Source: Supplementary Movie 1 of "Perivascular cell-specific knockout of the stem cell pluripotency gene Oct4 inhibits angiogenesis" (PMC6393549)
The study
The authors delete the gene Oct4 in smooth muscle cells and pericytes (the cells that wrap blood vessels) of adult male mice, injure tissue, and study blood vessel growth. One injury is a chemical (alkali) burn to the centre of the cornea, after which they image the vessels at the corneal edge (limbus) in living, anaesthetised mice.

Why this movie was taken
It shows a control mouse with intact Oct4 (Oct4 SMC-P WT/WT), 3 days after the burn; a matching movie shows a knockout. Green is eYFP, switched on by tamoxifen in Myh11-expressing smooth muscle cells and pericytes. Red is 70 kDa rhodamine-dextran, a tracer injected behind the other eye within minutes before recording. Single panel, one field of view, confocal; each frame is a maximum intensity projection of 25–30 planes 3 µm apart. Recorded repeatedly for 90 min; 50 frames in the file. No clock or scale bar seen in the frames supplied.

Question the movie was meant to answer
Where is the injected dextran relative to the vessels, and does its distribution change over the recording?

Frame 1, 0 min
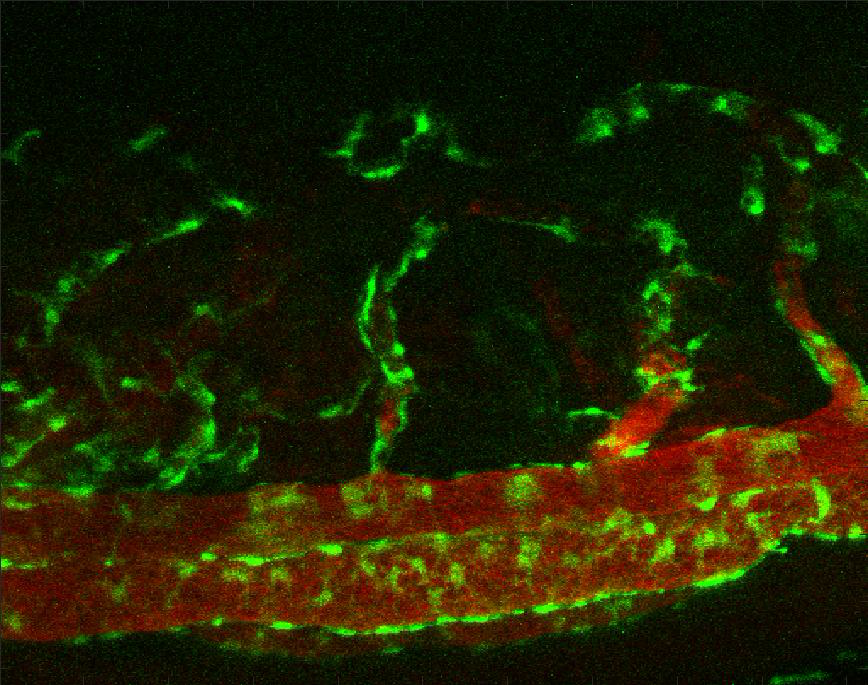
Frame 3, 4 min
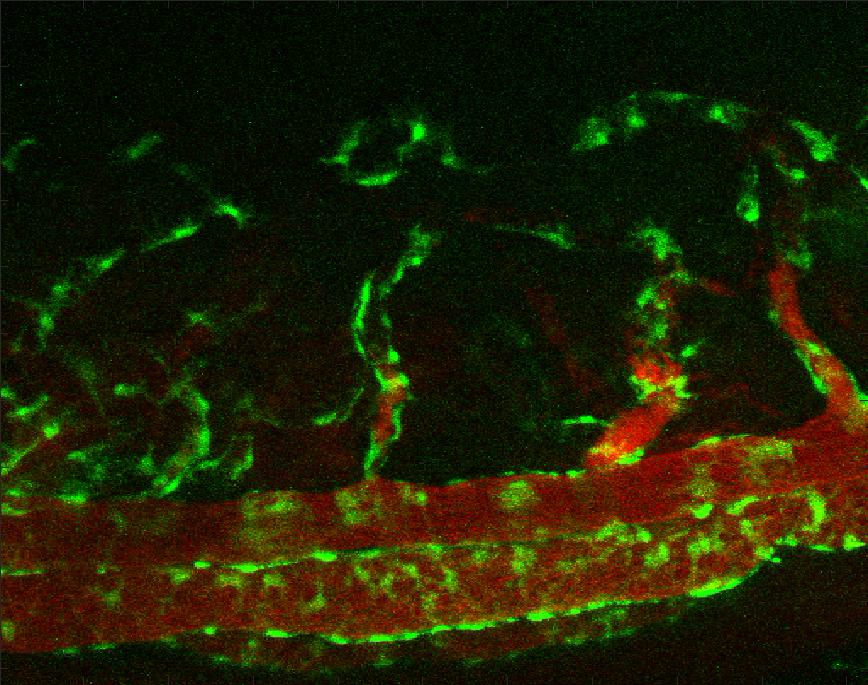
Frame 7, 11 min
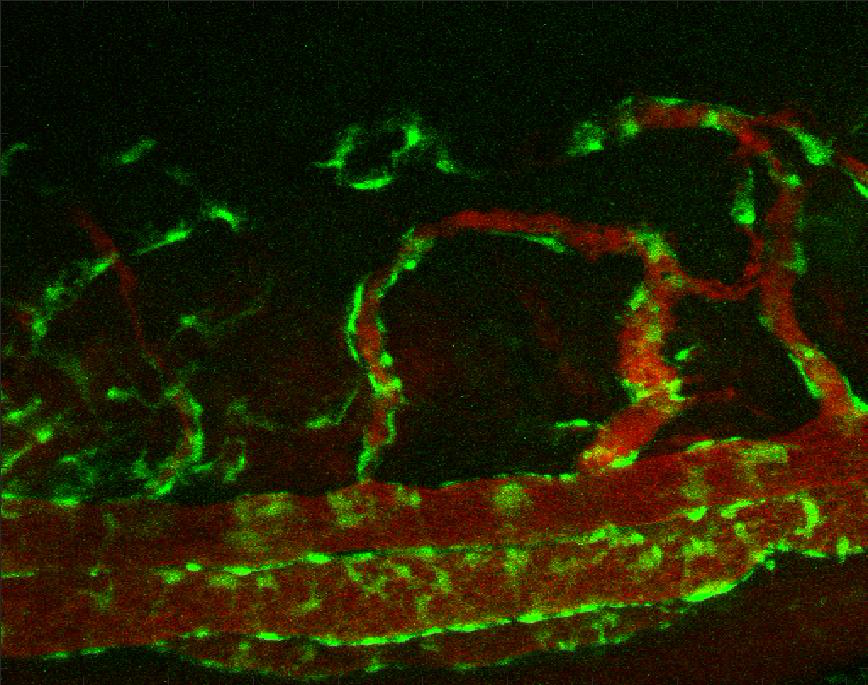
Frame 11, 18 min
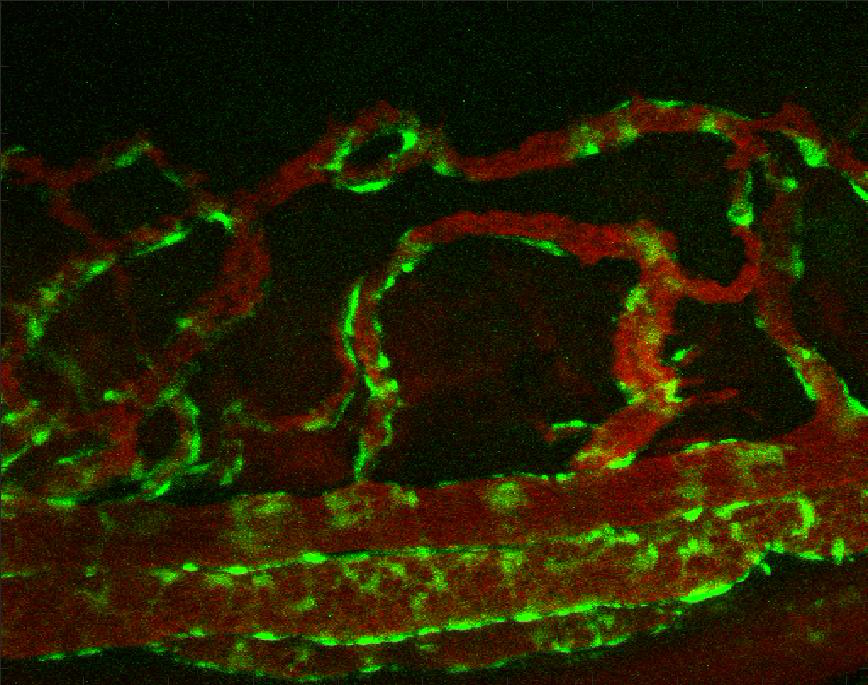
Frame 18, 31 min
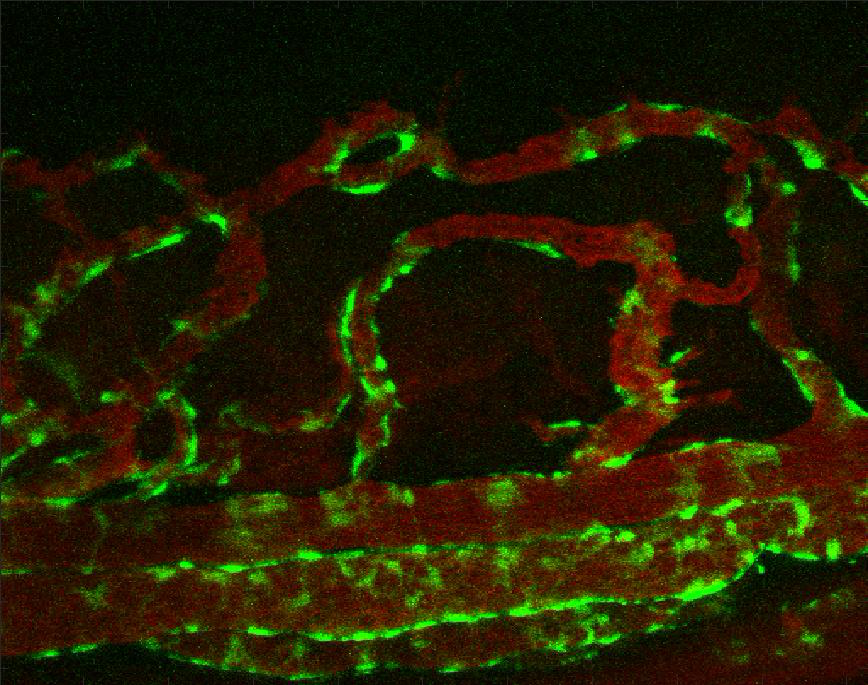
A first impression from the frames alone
Slow plasma front followed by sudden opening of a whole downstream route. Seen: tracer creeps along the outer arcade between 7 and 15 min, reaching the ring, then within one interval (about 2 min) fills the ring, the wide descending vessel and the left-hand arcs. Established: freely flowing capillaries normally fill within seconds of tracer reaching them, and new sprouts do not form in minutes. Inference: already open but stagnant vessels were recruited together, perhaps by release of a cell plug, relaxation of a mural constriction, or a perfusion-pressure change. Three days after a burn, anatomical vessels may therefore far exceed perfused ones at any moment.

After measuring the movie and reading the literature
Stalled corneal vessels refill suddenly, then lose tracer
In one mouse eye (one field, one movie) three days after a burn, vessels that already existed took up a blood-plasma tracer slowly for about 15 minutes, then a whole connected route filled within two minutes and part of it lost the tracer again over the next hour; why is not known.

What could not be tested comes first. This is one control animal, one field and one movie. Red cells, leukocytes, endothelium, blood pressure and eye pressure were not recorded, so the cause is unknown. The only test of a cause available, whether tissue drift tracks filling, came out negative (Spearman 0.04).

What is seen: the large limbal vessels carried dextran from the first frame, but the loops above them did not. Tracer crept along the outer arcade at roughly 0.3 um/s, covered 186 px in one interval, then at least 400 px in the next, filling the ring, the wide descending vessel and the left arcs. The result does not depend on the threshold. The first reader's observation is right, with two corrections. The change accelerated over two intervals, and the inner arch had done the same three frames earlier, so 2 of 2 traced routes fill suddenly. A second front had climbed a thin left vessel and stopped, leaving the silent stretch between two tracer columns.

Focus, splicing and saturation do not explain the fill. Full-calibre vessels cannot grow in two minutes, so lumens already existed. That part of the interpretation holds. 'Stalled' is inferred, because flow was not measured.

'Opening' suggests something lasting, and that fails in 1 of the 2 routes. After about frame 30 the ring and left arcs lose dextran, by about 71% and 57% from frame 20, while mural green on the same segments falls only 7% and 2%. The upper-left arc also lost green, so its loss is less certain. A brief reversal in frame 36 is not used, because left-side green rose with it.

On cause, the eye rested on a coverslip under ketamine/xylazine, filmed within three minutes of injection, and the tissue kept settling. Contact pressure remains the leading guess at about 40%, with a cell plug at about 30%. Neither is shown.

The knockout movie shows no late filling (0 of 1). One animal each cannot be assigned to genotype; published brain work, where pericyte loss increases stalls, points the other way. The paper's lectin image of a day-3 control shows a dense labelled network, against widespread non-perfusion. The arcades may also be ordinary limbal loops that predate the burn.

Fig. 4a shows this field nearly empty and then partly filled, without comment. The nearest known result is capillary stalling filmed in mouse cortex, beside slow reversible limbal non-perfusion during surgery. What is left as new is a multi-vessel corneal route that fills over minutes and partly empties. It is a modest single case, perhaps helped by the preparation.

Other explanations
1. Release of a cell plug as main trigger, about 30%. For: sharp fronts, about 40 px at frames 6-7; a segment bracketed by two tracer columns; sudden release. Against: cells unlabelled; lumen was not darker than flank before filling (16.4 versus 12.0).
2. Mural constriction and relaxation, about 12%. For: eYFP cells on the route. Against: no resolvable outline change; a site outside the field cannot be excluded.
3. Systemic pressure or anaesthesia, about 15%. For: ketamine/xylazine. Against: the two routes fill three frames apart and the limbus shows no step; pressure in this session not reported.
4. Free diffusion into stagnant plasma. Textbook D about 40 um2/s gives about 94 um per interval, so the creep alone does not prove flow. Against it for the jump: >=240 um to a full plateau in one interval.
5. Focus, splice or scaling: <3% for the fill. For the late loss about 10% in ring and left arc, more in the upper-left arc; for frame 36 a real possibility.
6. New sprouts joining, <2%.

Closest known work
Nearest: PMC10495839, opened: capillary stalls filmed with plasma dextran in mouse cortex, most <8 s. Same: flow stops and restarts in an existing lumen. Left as new: a connected multi-vessel corneal route, tracer front over minutes, whole-route fill and later partial loss, in one animal.
- PMC7393894, opened: human limbal vessels lost flow during cataract surgery, back after about 5 min; raised eye pressure suspected. Same: slow reversible limbal non-perfusion. Differs: surgery, no tracer.
- PMC8962364, opened: pericyte loss increases brain stalls. Opposite in direction to this pair of movies, where the pericyte-intact control is the one that fills late.
- PMC6045577, opened: wounded mouse cornea, dextran, perfusion and pruning over days; passages found report no minute-scale front.
- PMC4999823, opened: non-perfused pruned sprout tips, rat cornea.
- PMC8669669, opened: preferential flow pathways, chick membrane, hours.
- PMC12340613, PMC11249390: openings only.

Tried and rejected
- Focus shift at the fill: rejected.
- Drift as the driver: tested, no correlation with filling (rho 0.04); contact pressure lowered from about 50% to 40%.
- Frame 36 as evidence of flow reversal: withdrawn, because left-side green rose with red. Splice rejected: its green matches neighbours best.
- Threshold artefact: rejected.
- Collapsed lumen reopening: no mural shift above 0.55 px at 9->10; lumen width not measurable.
- Packed red cells as a dark silhouette: not found, lumen brighter than flank.
- Free diffusion as sole cause: rejected for the jump, not the creep.
- 'Lasting opening': rejected by the later loss.

